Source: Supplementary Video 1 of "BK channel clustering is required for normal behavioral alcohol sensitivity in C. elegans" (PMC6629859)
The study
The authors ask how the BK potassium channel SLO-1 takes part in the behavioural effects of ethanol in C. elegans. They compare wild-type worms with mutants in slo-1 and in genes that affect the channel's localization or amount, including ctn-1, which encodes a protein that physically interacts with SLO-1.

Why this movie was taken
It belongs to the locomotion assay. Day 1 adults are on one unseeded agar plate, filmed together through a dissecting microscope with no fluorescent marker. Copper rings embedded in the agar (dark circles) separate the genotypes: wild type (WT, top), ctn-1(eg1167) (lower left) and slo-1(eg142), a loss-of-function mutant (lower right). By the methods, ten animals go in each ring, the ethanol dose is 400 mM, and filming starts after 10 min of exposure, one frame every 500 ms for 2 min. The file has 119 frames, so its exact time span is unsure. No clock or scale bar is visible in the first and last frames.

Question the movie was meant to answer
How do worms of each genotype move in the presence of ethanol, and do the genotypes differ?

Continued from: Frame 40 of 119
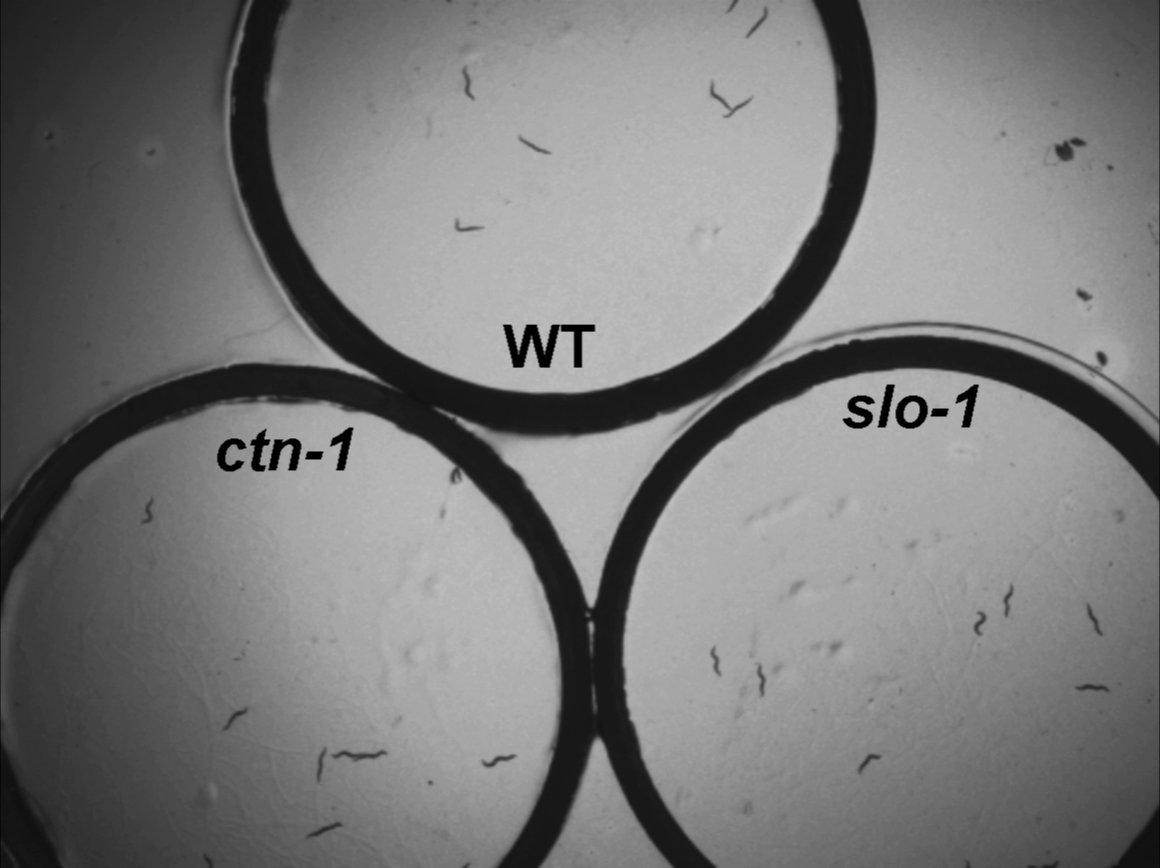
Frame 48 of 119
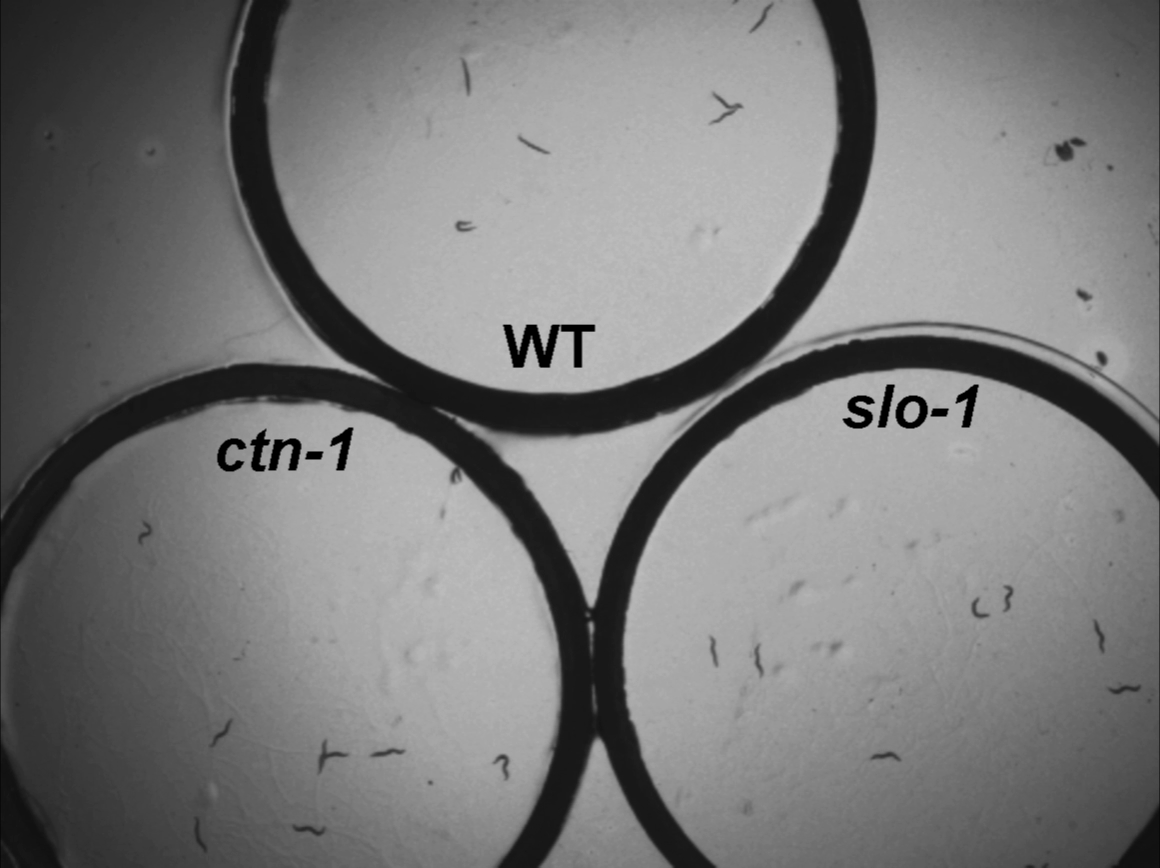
Loss of either protein leaves both thrust and steering working in ethanol, and the ctn-1 worms' shortfall in travel at frame 40 now looks partly like pausing. Over a nominal 4 seconds most trackable ctn-1 worms shift by about a third to over half a body length, and one crawls into view almost a body length from the edge. The end-to-end pair separates, the isolated worm advances and folds into a hook, and another hooks almost in place.

Among slo-1 worms, one travels nearly a body length and most others a third to a half. One turns from an S into a C with little progress, probably reorienting, while its neighbour deepens its bends in place.

Wild-type animals travel little, but the lowest one drives its head bend much deeper. It first opens its hook and slips back again by under a fifth of a body length, then folds the same end over until that end lies back alongside its body in a tight U. Strong one-sided contraction therefore reaches mid-body, and a second backward slip before the fold suggests an omega-like turn in progress, run slowly, although a stalled bend is still possible. The two touching worms slowly slide past each other.

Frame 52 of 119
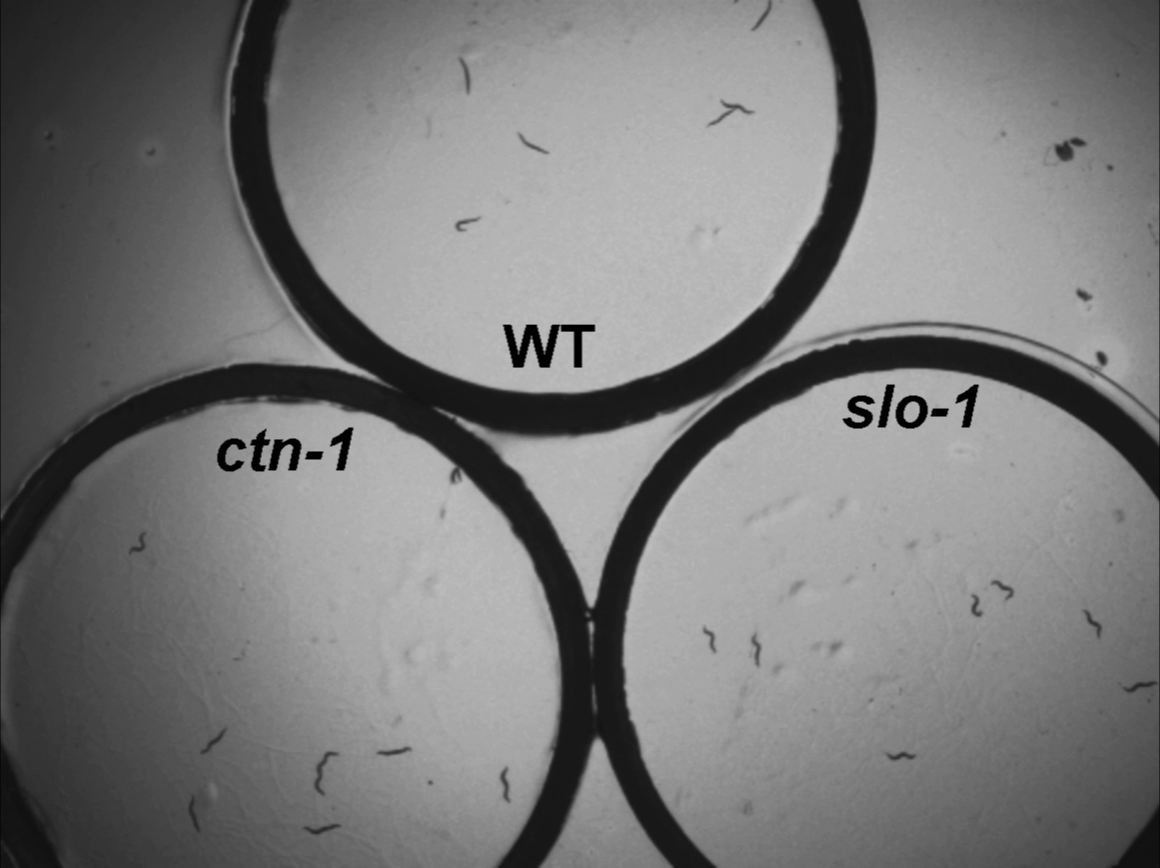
Both mutants and wild type can turn a deep bend into a new heading, but the mutants do it faster. The ctn-1 worm hooked near the ring's edge slides out of its curve within about a nominal second, its trailing end unrolling last, then travels about half a body length as an S. The isolated ctn-1 worm also opens from hook to wave. Most of the others advance about a third to half a body length over 2 seconds, though two touching animals now blend into one outline. Most slo-1 worms cover a similar range, and the C-shaped one becomes an S almost in place as its neighbour turns.

The lowest wild-type worm keeps the bend in one place while its body threads through it: the arm that folded over lengthens and points back the way the worm came, and the trailing arm shortens to a small hook. This is the form of an omega turn, in which the head doubles back and the body follows round the bend. The bend is thus travelling along the body, so ethanol has slowed the turn without stopping it. One clustered wild-type worm slides roughly a third of a body length across its neighbour, so weak propulsion persists.

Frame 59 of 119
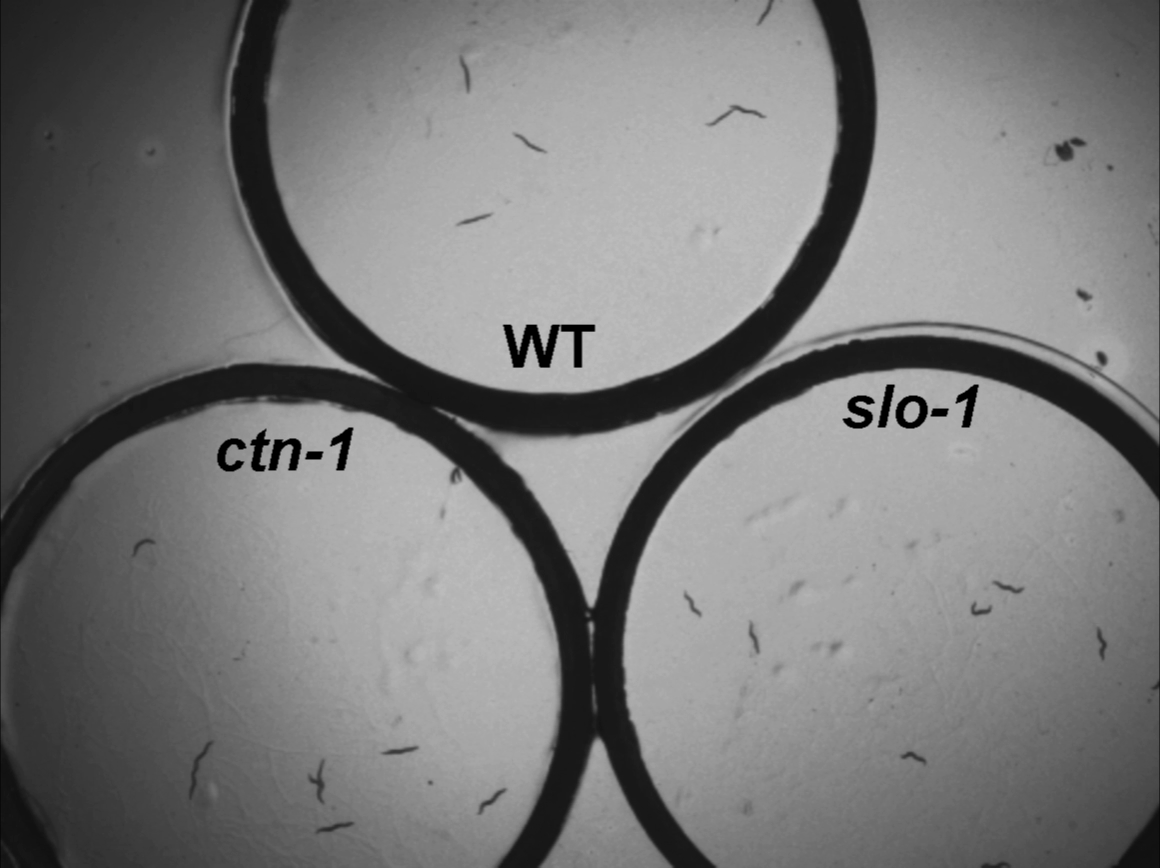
A wild-type worm completes a full reorientation in ethanol. Over a nominal 3.5 seconds the lowest animal's trailing end unrolls out of the hook, and it finishes straight, pointing roughly 160 degrees from the direction it faced before the turn, with its centre shifted about a third of a body length. The whole sequence, from first head bend to last unrolling, took about 9 to 10 nominal seconds, whereas the mutants' hook turns so far took about 1 to 3. The turning programme therefore survives, and what ethanol probably weakens is the drive that sets its speed and the crawling that should follow. One clustered worm again slides about a third of a body length until the pair lies nearly end to end, while the other wild-type worms stay put.

Both mutants also turn bending into a new heading. The ctn-1 worm nearest the ring curls one end, then within about 1.5 seconds swings onto a diagonal and advances roughly half a body length. A slo-1 worm tightens into a hook and partly reopens, while another crawls about a full body length.

Other ctn-1 worms move less, and two pairs touch or cross, hiding individual progress, so the mutants still cannot be ranked.

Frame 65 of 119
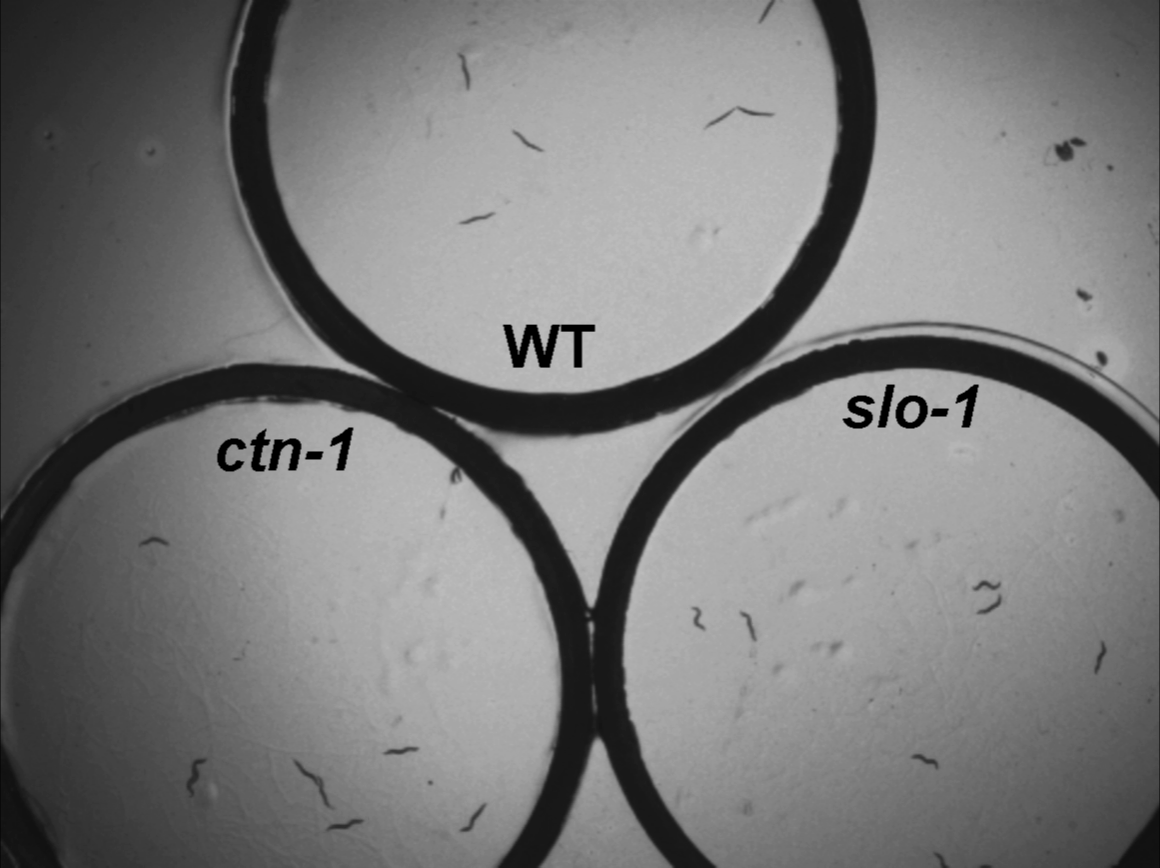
The slo-1 worms keep turning deep contractions into fresh waves in ethanol. The hooked animal opens into an S within about a nominal 1.5 seconds, then bends into an arc after moving only a fraction of a body length. Its neighbour slides roughly two-thirds of a body length until the two lie side by side. Another tightens its bends while moving nearly half a body length, and most others shift by a third to a half.

The ctn-1 worms also travel: the one nearest the ring covers over half a body length along its diagonal, and the isolated worm flattens its C and advances about a third. The crossed pair slides apart until nearly end to end, while one worm hardly moves.

Most wild-type worms stay almost in place, though one clustered worm slides on by about a quarter of a body length. The lowest, having just turned, flexes its leading end slightly but moves less than a tenth of a body length, so vigorous forward crawling does not follow its turn. Such quiet gaps fit bending waves that are seldom renewed, probably because SLO-1 damps motor drive, though this movie cannot separate effects on command neurons, motor neurons and muscle.

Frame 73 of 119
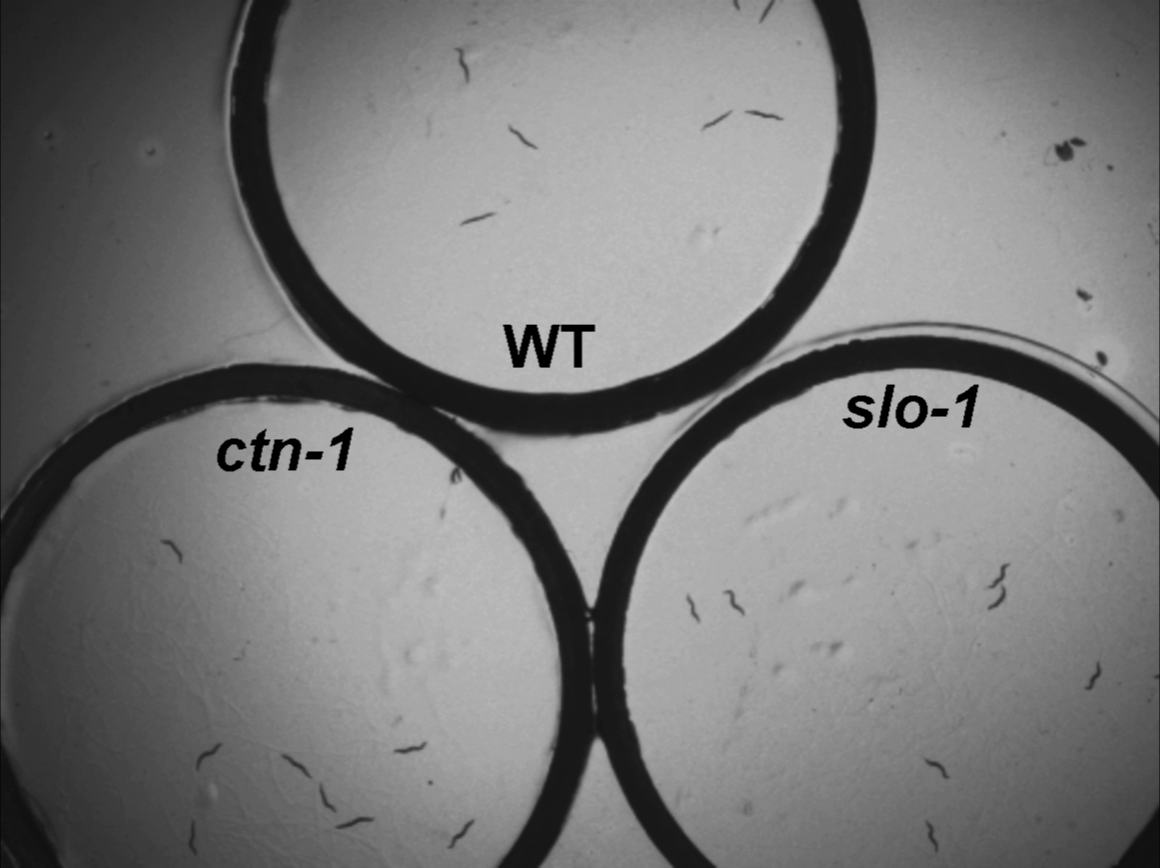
Worms lacking SLO-1 can still switch direction in ethanol, so the circuits that choose forward or backward crawling remain responsive. One slo-1 worm with tight bends slides one way along its body axis for about a nominal 1.5 seconds, then reverses course and lengthens its wave. The side-by-side pair swings together from crosswise to lengthwise, while others travel about a third to four-fifths of a body length and another crawls in from the hidden part of the ring.

The ctn-1 worms behave similarly. One outline from the last frame resolves into two animals drawing apart, the lower moving over a body length, so at frame 65 it was probably an overlapping pair. Others shift by about a third to two-thirds.

Wild-type worms creep at most about a quarter of a body length; the end-to-end pair opens a small gap, one worm just enters view, and the lowest stays still. Ethanol's depression therefore persists but is incomplete, consistent with SLO-1 damping motor output.

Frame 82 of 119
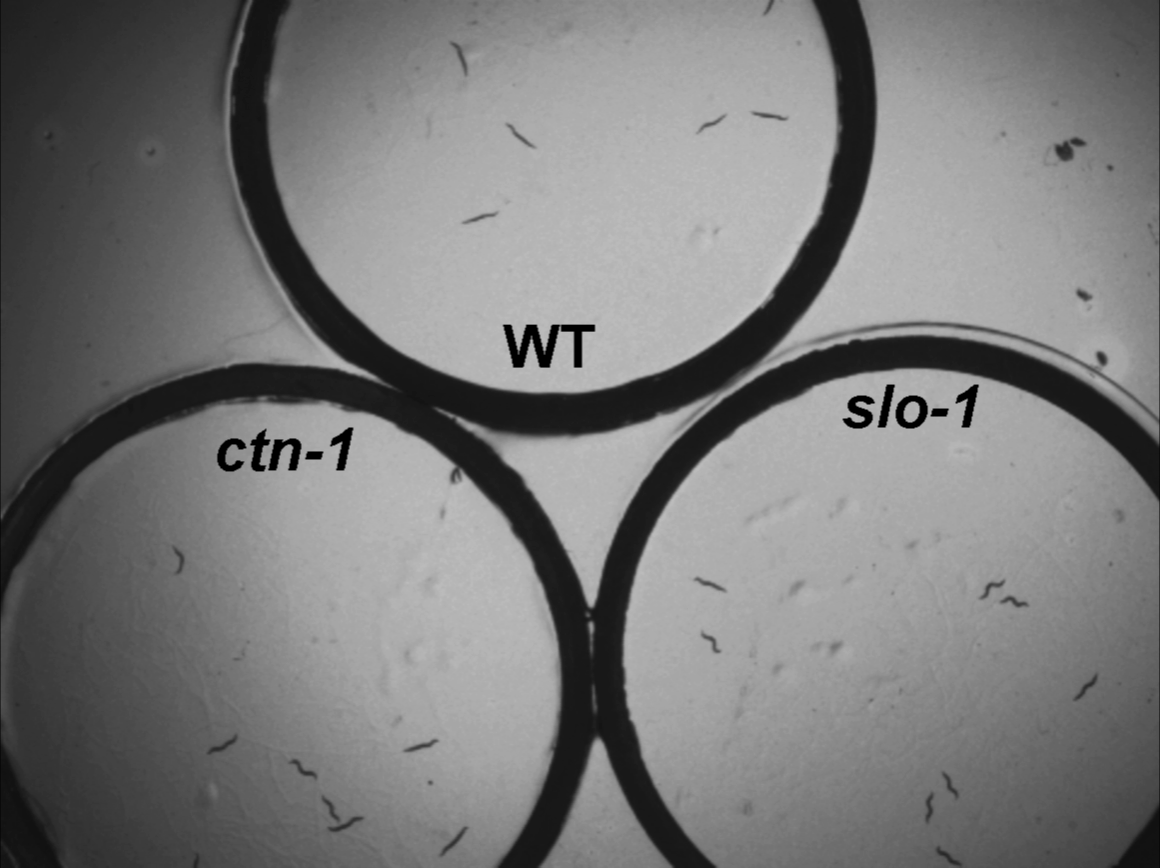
Worms lacking SLO-1 complete a full reorientation in ethanol within seconds. The lower of the paired slo-1 worms curls into a tight C by about a nominal 1.5 seconds, reopens by about 3, then leads away on a new heading as a wave while its partner slides the other way. This resembles the deep-bend turns of undrugged worms, so the handover from one-sided contraction back to a travelling wave probably works. The two worms near the ring's inner edge pass in opposite directions, each moving about a body length, and another crawls into view.

The ctn-1 worms bend just as deeply but mostly shift only a fifth to half a body length. The isolated one curls into a C and two neighbours come into contact. This is the third such dip, so lower travel than slo-1 is plausible, though pausing and contact could still explain it.

Wild-type worms creep by under a fifth of a body length and start no deep bend, and the lowest stays still, so the depression is not wearing off visibly.

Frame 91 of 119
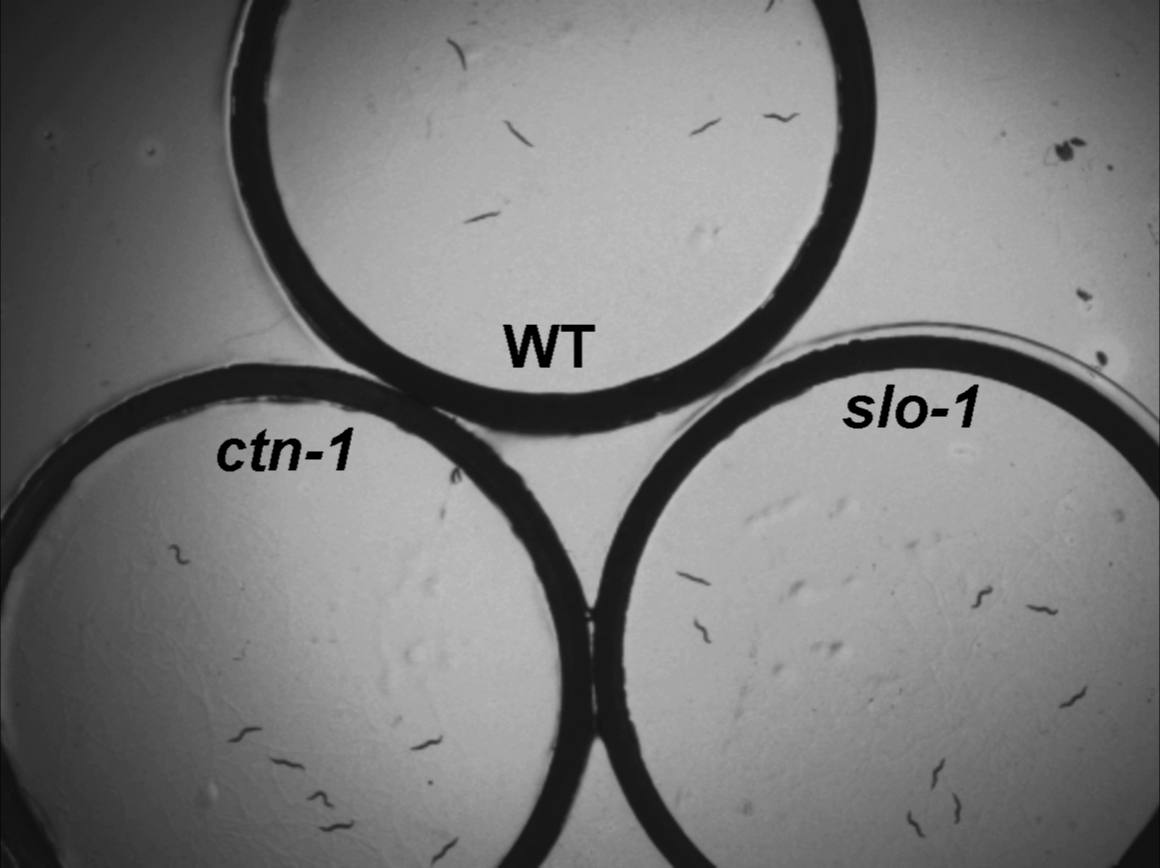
Worms lacking SLO-1 again run their bending waves in either direction in ethanol, so the forward/backward switch still reaches the muscle. One slo-1 worm slides a short way along its axis, then after about a nominal 2.5 seconds backs up past its starting point, so its net shift of about a third of a body length hides the motion. Its former neighbour travels steadily for about a body length, the lower pair slide past each other, and a third worm crawls fully into view beside them.

The ctn-1 worms mostly shift a fifth to three-quarters of a body length. The isolated one opens its C nearly straight, then rebends into an S in place, and the touching pair separate. Less travel than slo-1 recurs here, strengthening a possible partial effect without proving it.

One clustered wild-type worm takes on a shallow wave and creeps about a third of a body length, so a weak wave can still form. The others barely move, consistent with ethanol-activated SLO-1 limiting motor drive rather than abolishing it.

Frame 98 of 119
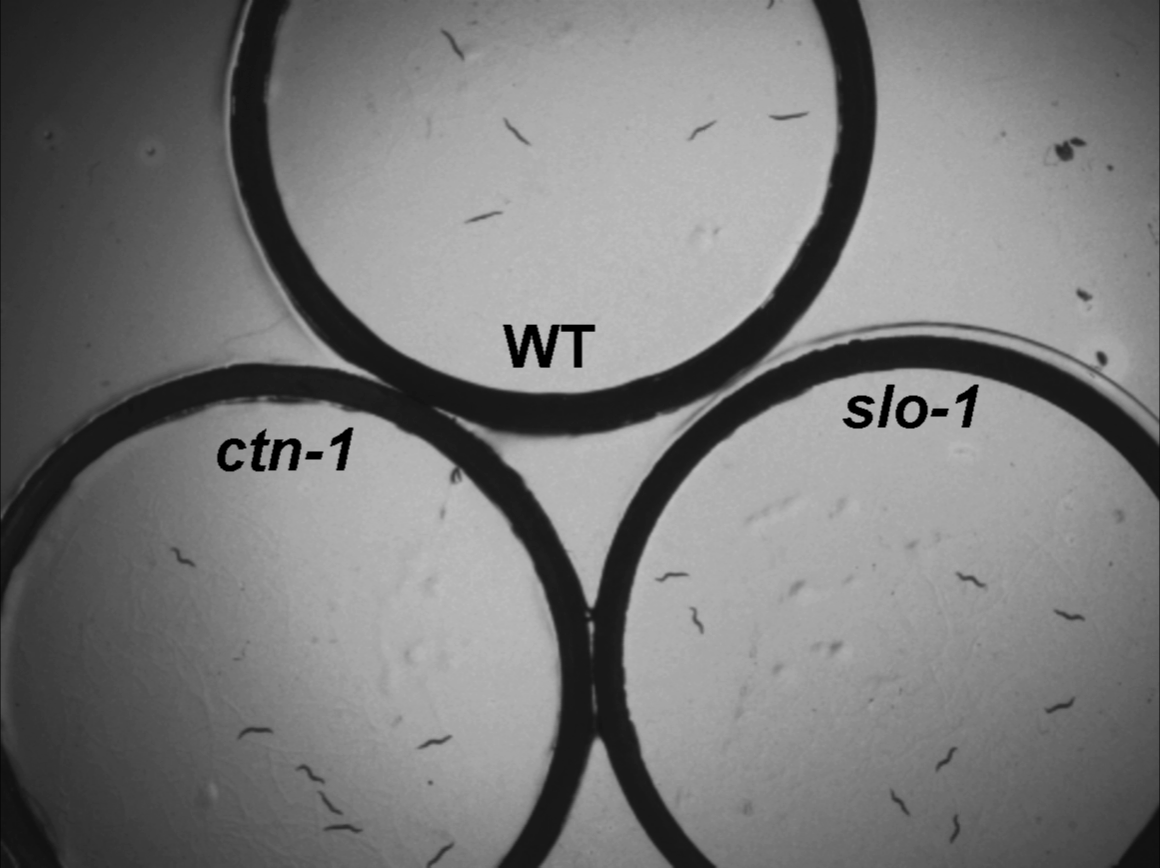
Loss of SLO-1 again leaves a full reorientation intact in ethanol, and fast. One slo-1 worm folds from an S into a tight hook within about a nominal second, then its trailing end unrolls. By about 2.5 seconds it is a wave lying roughly crosswise to its old heading, and it begins to slide away. Strong one-sided contraction thus gives way promptly to alternating drive. Most other slo-1 worms shift about two-fifths to four-fifths of a body length.

The ctn-1 worms keep wave-like bodies but mostly move only a fifth to a third of a body length, with one covering about two-thirds. The isolated animal changes its bends almost in place, perhaps with a brief reversal. Such recurring shortfalls suggest partial escape, with some ethanol-sensitive SLO-1 perhaps still working, but turning and pausing remain alternatives.

The wild-type worm that had formed a shallow wave flattens nearly straight after a small creep, so its weak wave was not sustained. One neighbour creeps about a quarter; the rest barely move.

